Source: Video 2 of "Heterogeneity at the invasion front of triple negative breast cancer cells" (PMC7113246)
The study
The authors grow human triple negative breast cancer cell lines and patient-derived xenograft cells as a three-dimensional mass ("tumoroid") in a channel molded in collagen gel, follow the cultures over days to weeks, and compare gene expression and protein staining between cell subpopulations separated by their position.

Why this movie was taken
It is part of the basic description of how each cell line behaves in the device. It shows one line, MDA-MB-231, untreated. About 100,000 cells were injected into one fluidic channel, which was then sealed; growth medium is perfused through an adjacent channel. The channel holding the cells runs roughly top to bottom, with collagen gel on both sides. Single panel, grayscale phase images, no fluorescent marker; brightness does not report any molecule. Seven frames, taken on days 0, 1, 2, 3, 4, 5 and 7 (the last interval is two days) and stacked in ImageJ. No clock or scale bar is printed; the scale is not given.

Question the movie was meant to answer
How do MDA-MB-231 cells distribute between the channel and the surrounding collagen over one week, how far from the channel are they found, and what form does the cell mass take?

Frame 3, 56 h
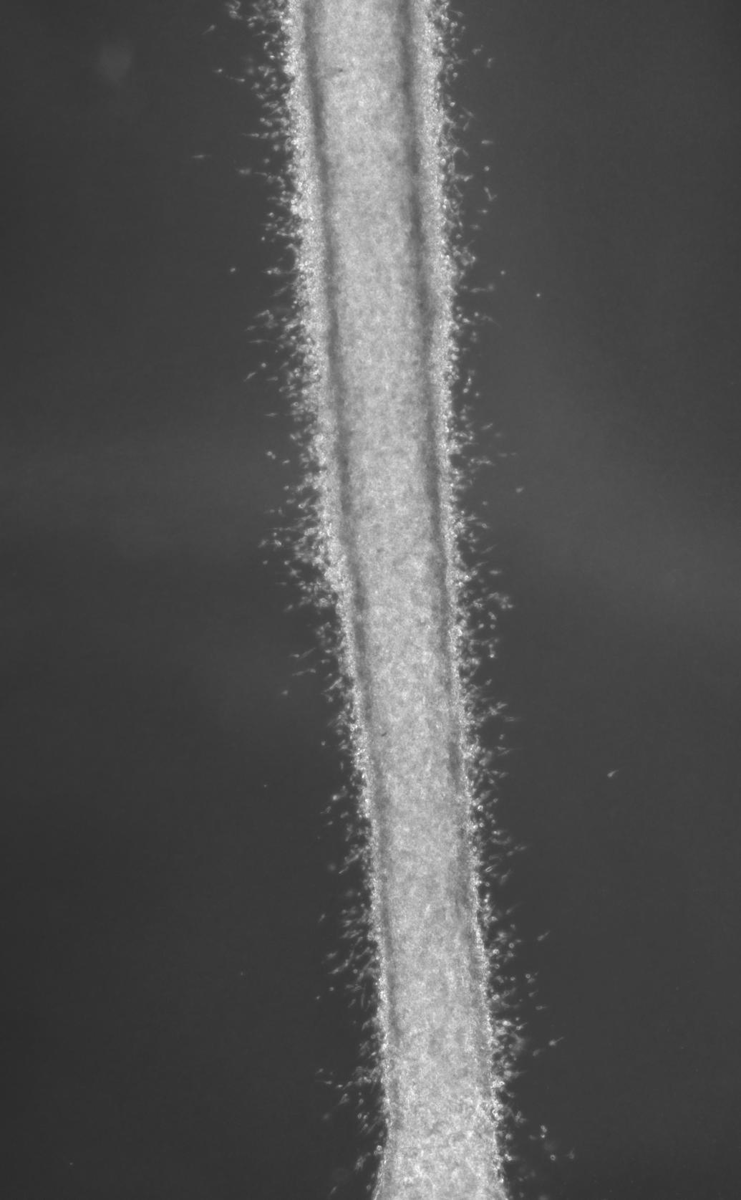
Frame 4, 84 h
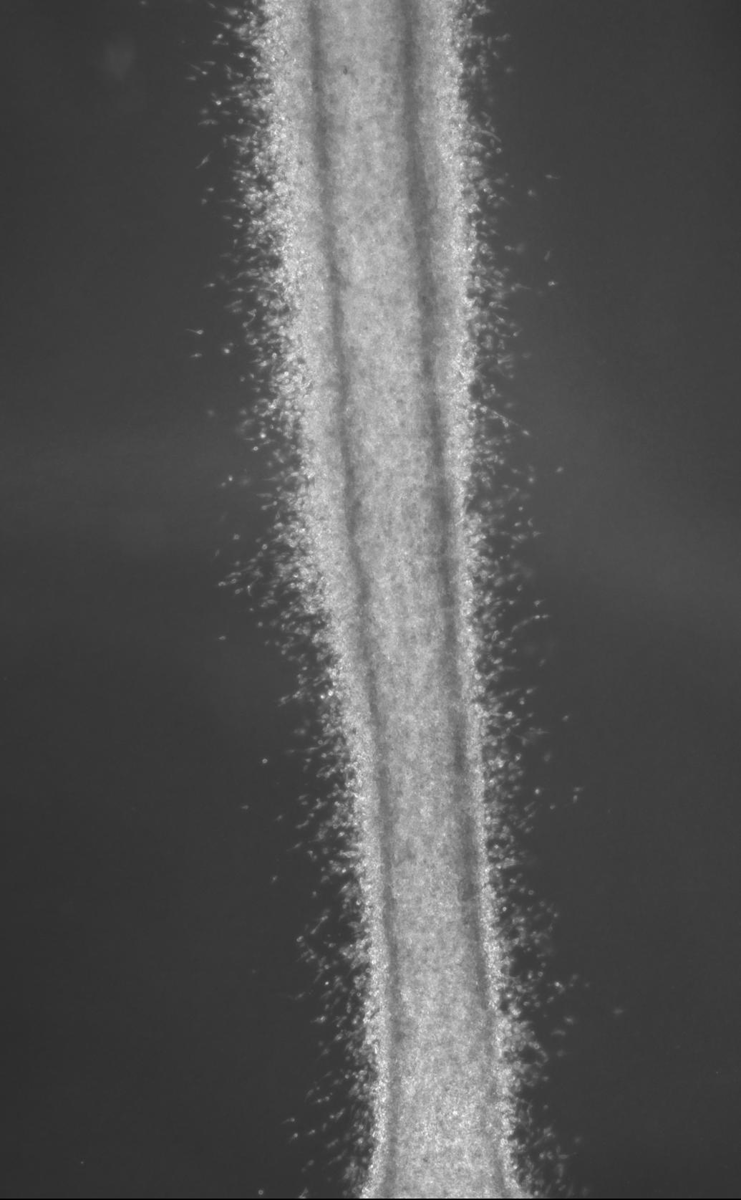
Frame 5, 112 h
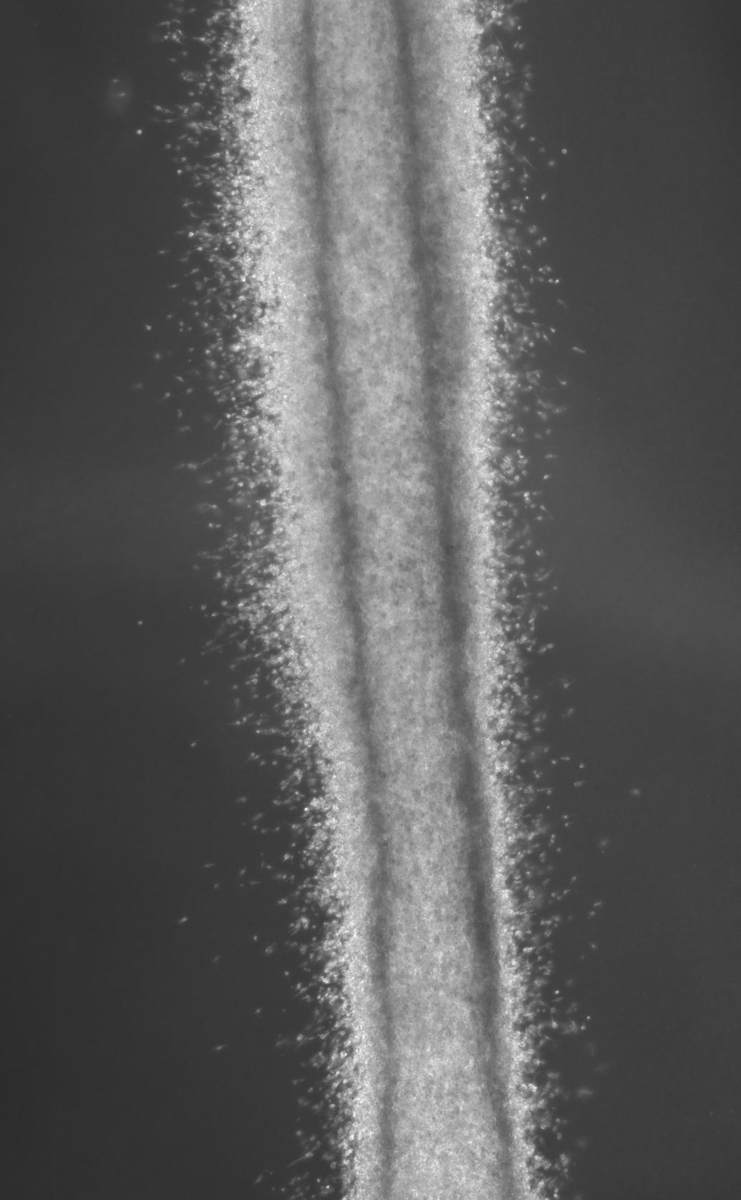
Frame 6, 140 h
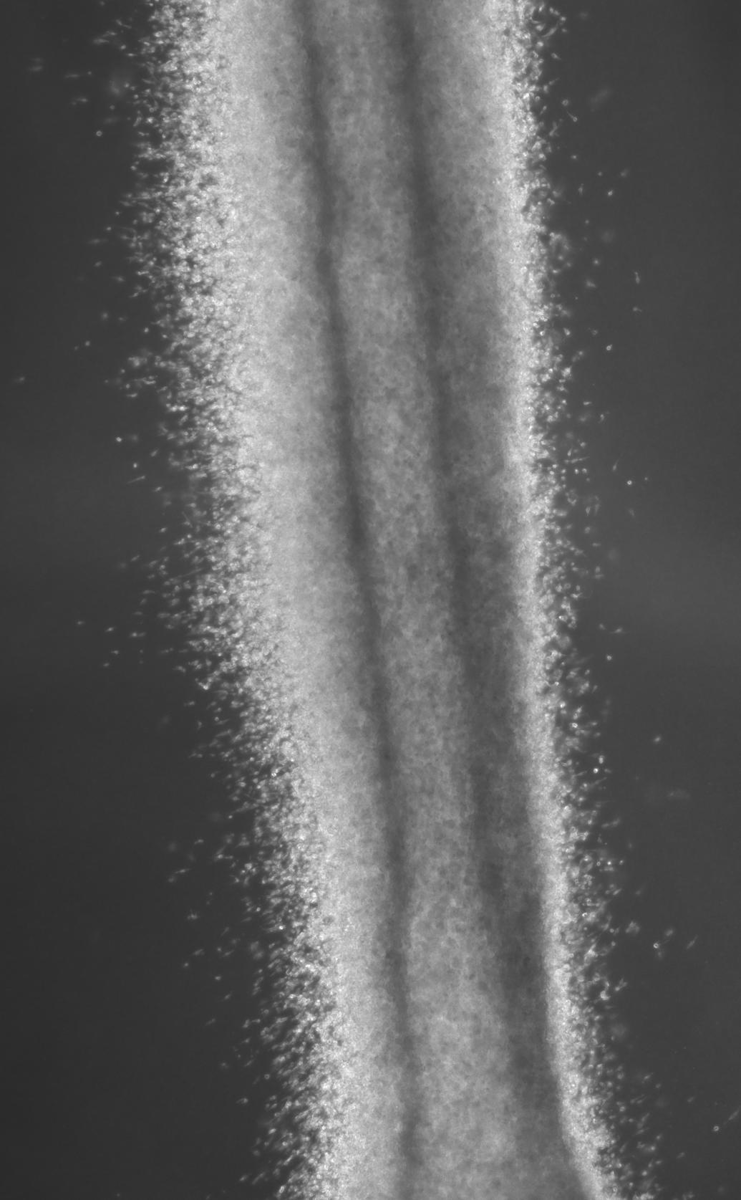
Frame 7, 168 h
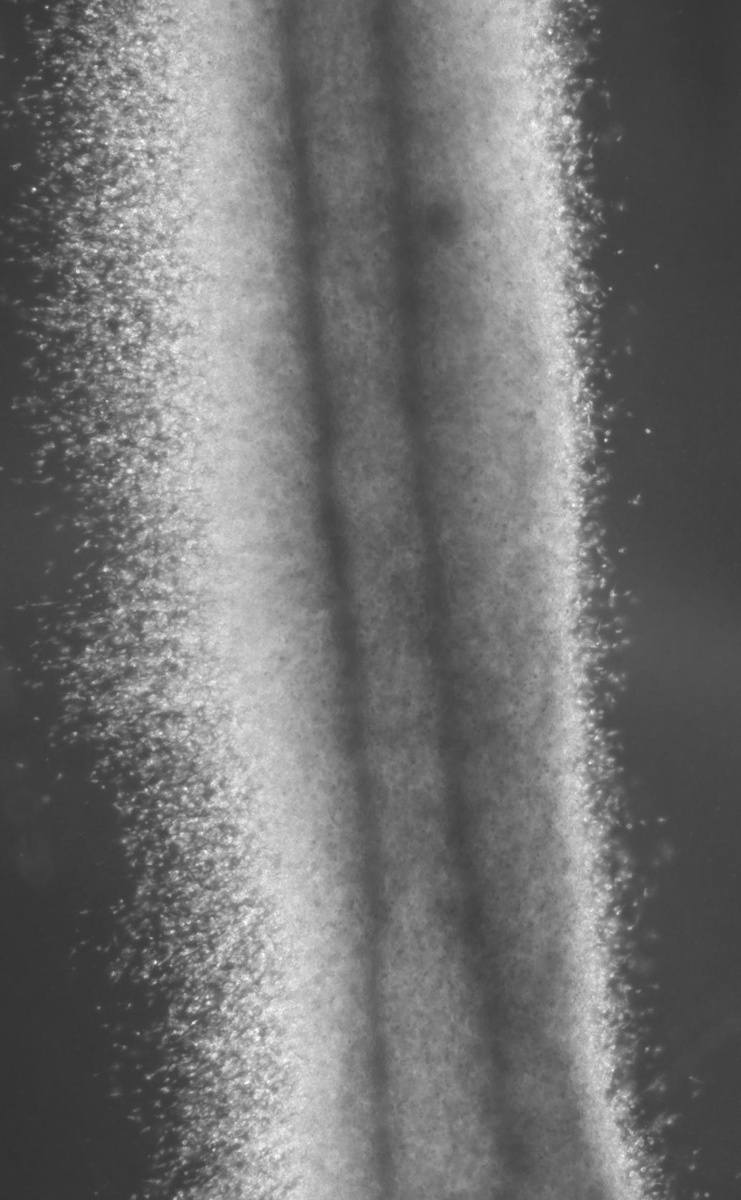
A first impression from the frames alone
The core dims without changing width, most where the rims are thickest. Seen: after the first days the core keeps its width but becomes progressively dimmer than the outer rim. On days 5 and 7 it is darker in the upper and middle stretches and stays brighter near the lower end, where the rims are thinner. Inference: local rim thickness may control the darkening, either because surrounding cells consume oxygen and nutrients or because more tissue above and below removes light. The variation along one channel allows these to be compared within a single culture. Brightness reports no molecule here, so death is not shown.

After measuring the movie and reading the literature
Middle of a cancer-cell channel darkens over days
In the one culture filmed, the middle of a channel filled with breast cancer cells lost more than half of its brightness above background in a week, but neither the cause nor the suggested local link to the thickness of the surrounding cell layer could be shown.

The causal test is missing: depth, transmission, oxygen and death were never measured for this line. What follows is one channel of one MDA-MB-231 culture.

Seen. Cells leave the channel and build bright rims. Between days 2 and 7 the core in the upper third falls from 183 to 102 while local background is steady, and the dark lines bounding it stay 91-98 pixels apart. On day 7 the lower end is brighter (121). So dimming, steady width and the top-to-bottom difference are real.

Not established. The relation to rim thickness is one shared gradient: rho -0.66 on day 7, but -0.16 after a straight line is removed, and widening between days 5 and 7 does not predict dimming (rho 0.06). This null is weak: a relation of the trend's own size would have been detected in only 19 of 47 trials on day 7, though one twice as large in 47 of 47. Taken by side, the right rim goes the wrong way (+0.49). Day-0 core brightness already predicts day-7 width (rho -0.87), although the core was level on day 2.

Cause, inferred. I favour light lost in a thicker, denser mass plus phase edge effects (55%). All 3 PDX cultures, seeded with ten times more cells, look darker than gel on day 0, and HCC1937 has a dark stretch on day 0. Dense or different cells can therefore look dark before days of starvation. Two measurements go against the simple version: at equal depth from the outer edge the right side is darker in 57 of 57 rows on days 5 and 7, and the core is brighter than both bounding lines in 57 of 57 rows. Optical asymmetry or uneven cell density must be added.

Shortage and death (20%) remain possible. SUM149 goes from 157 to 32, below background, with sparse rims, so thick rims are not required there; only 1 of 5 other movies shows this progressive whole-core darkening, and BT549 does not keep dimming.

The paper shows the dark day-7 core in Fig. 1B without discussing it; no MDA-MB-231 section was found. The nearest paper I opened, on the same device design, found interior debris in PC3 but not DU145. Darkness tracks necrosis in some spheroids, differently by cell type. New here is only the measured time course.

Deciding test: cleared or sectioned cultures with hypoxia and death stains on day 5, several channels, rim growth blocked in some.

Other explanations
A. Shortage of oxygen or nutrients and death in the core, set by the rim: about 20% as main cause, possible contributor. For: interior debris in PC3 tumoroids in the same device design; bright-field darkness tracks necrosis staining in HT-29 spheroids. Against: no marker for MDA-MB-231; no local relation found (weak test); SUM149 core goes 157 to 32 (background 37 to 57) with sparse rims, so thick rims are not required in that line. HCC1937 sections show similar Ki-67 in mass and invading cells, but that is another line.
B. Phase halo, shade-off or uneven light as the main cause: about 15%. For: two dark lines at the old wall with a brighter core between, and a consistent left-right asymmetry. Against: the core is textured and its level falls over days while background is stable.
C. Exposure or display rescaling: under 5%.
D. Not exclusive: a pre-existing end-to-end difference in seeding, depth or position sets both rim width and late core brightness, about 50%. For: day-0 brightness versus day-7 width rho -0.87. Against: the core was level on day 2.
Remainder unassigned, including compaction.

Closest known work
Nearest opened: PMC5589910, same device design, PC3 and DU145; debris in the PC3 interior, not in DU145; Ki-67 at the interface and in invading cells; 500 micrometres chosen because such spheroids show central hypoxia or necrosis. Left as new: only the measured time course of core dimming in one MDA-MB-231 channel.
PMC13577338 (opened at passages on 'dark'): dark bright-field core correlates with necrosis stain in spheroids, with different patterns between cell types; here there is no stain and the mass is a channel.
PMC13768457 (opened, one-word search, no match): MDA-MB-231 spheroid compaction and invasion; relevance from abstract only.
Not opened, abstracts only: PMC13347032 (spheroid opacity from scattering), PMC6795907 (scattering and absorption in thick specimens), PMC13523129 (duct filled with MDA-MB-231); whether the last shows core darkening is unchecked.

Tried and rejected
First tracing locked on wrong edges on days 2-3; redone. Day-2 lower right edge still unreliable, so day-2 tissue width not used. Global drift and saturation checked, rejected; frame 4 has a black last row. Detrended null given a sensitivity check: weak, so no longer read as evidence that the local link is absent; false-positive rate at zero effect was not measured. SUM149 core versus outside bright pixels, rho -0.34 to -0.78 from frame 5: points toward the reader's link, but the strongest values come at the bulge where the mass itself is wider, so confounded. A symmetric-thickness account in its simplest form is contradicted by a check. The word search of the source paper failed although listed words occur, so it was not used.

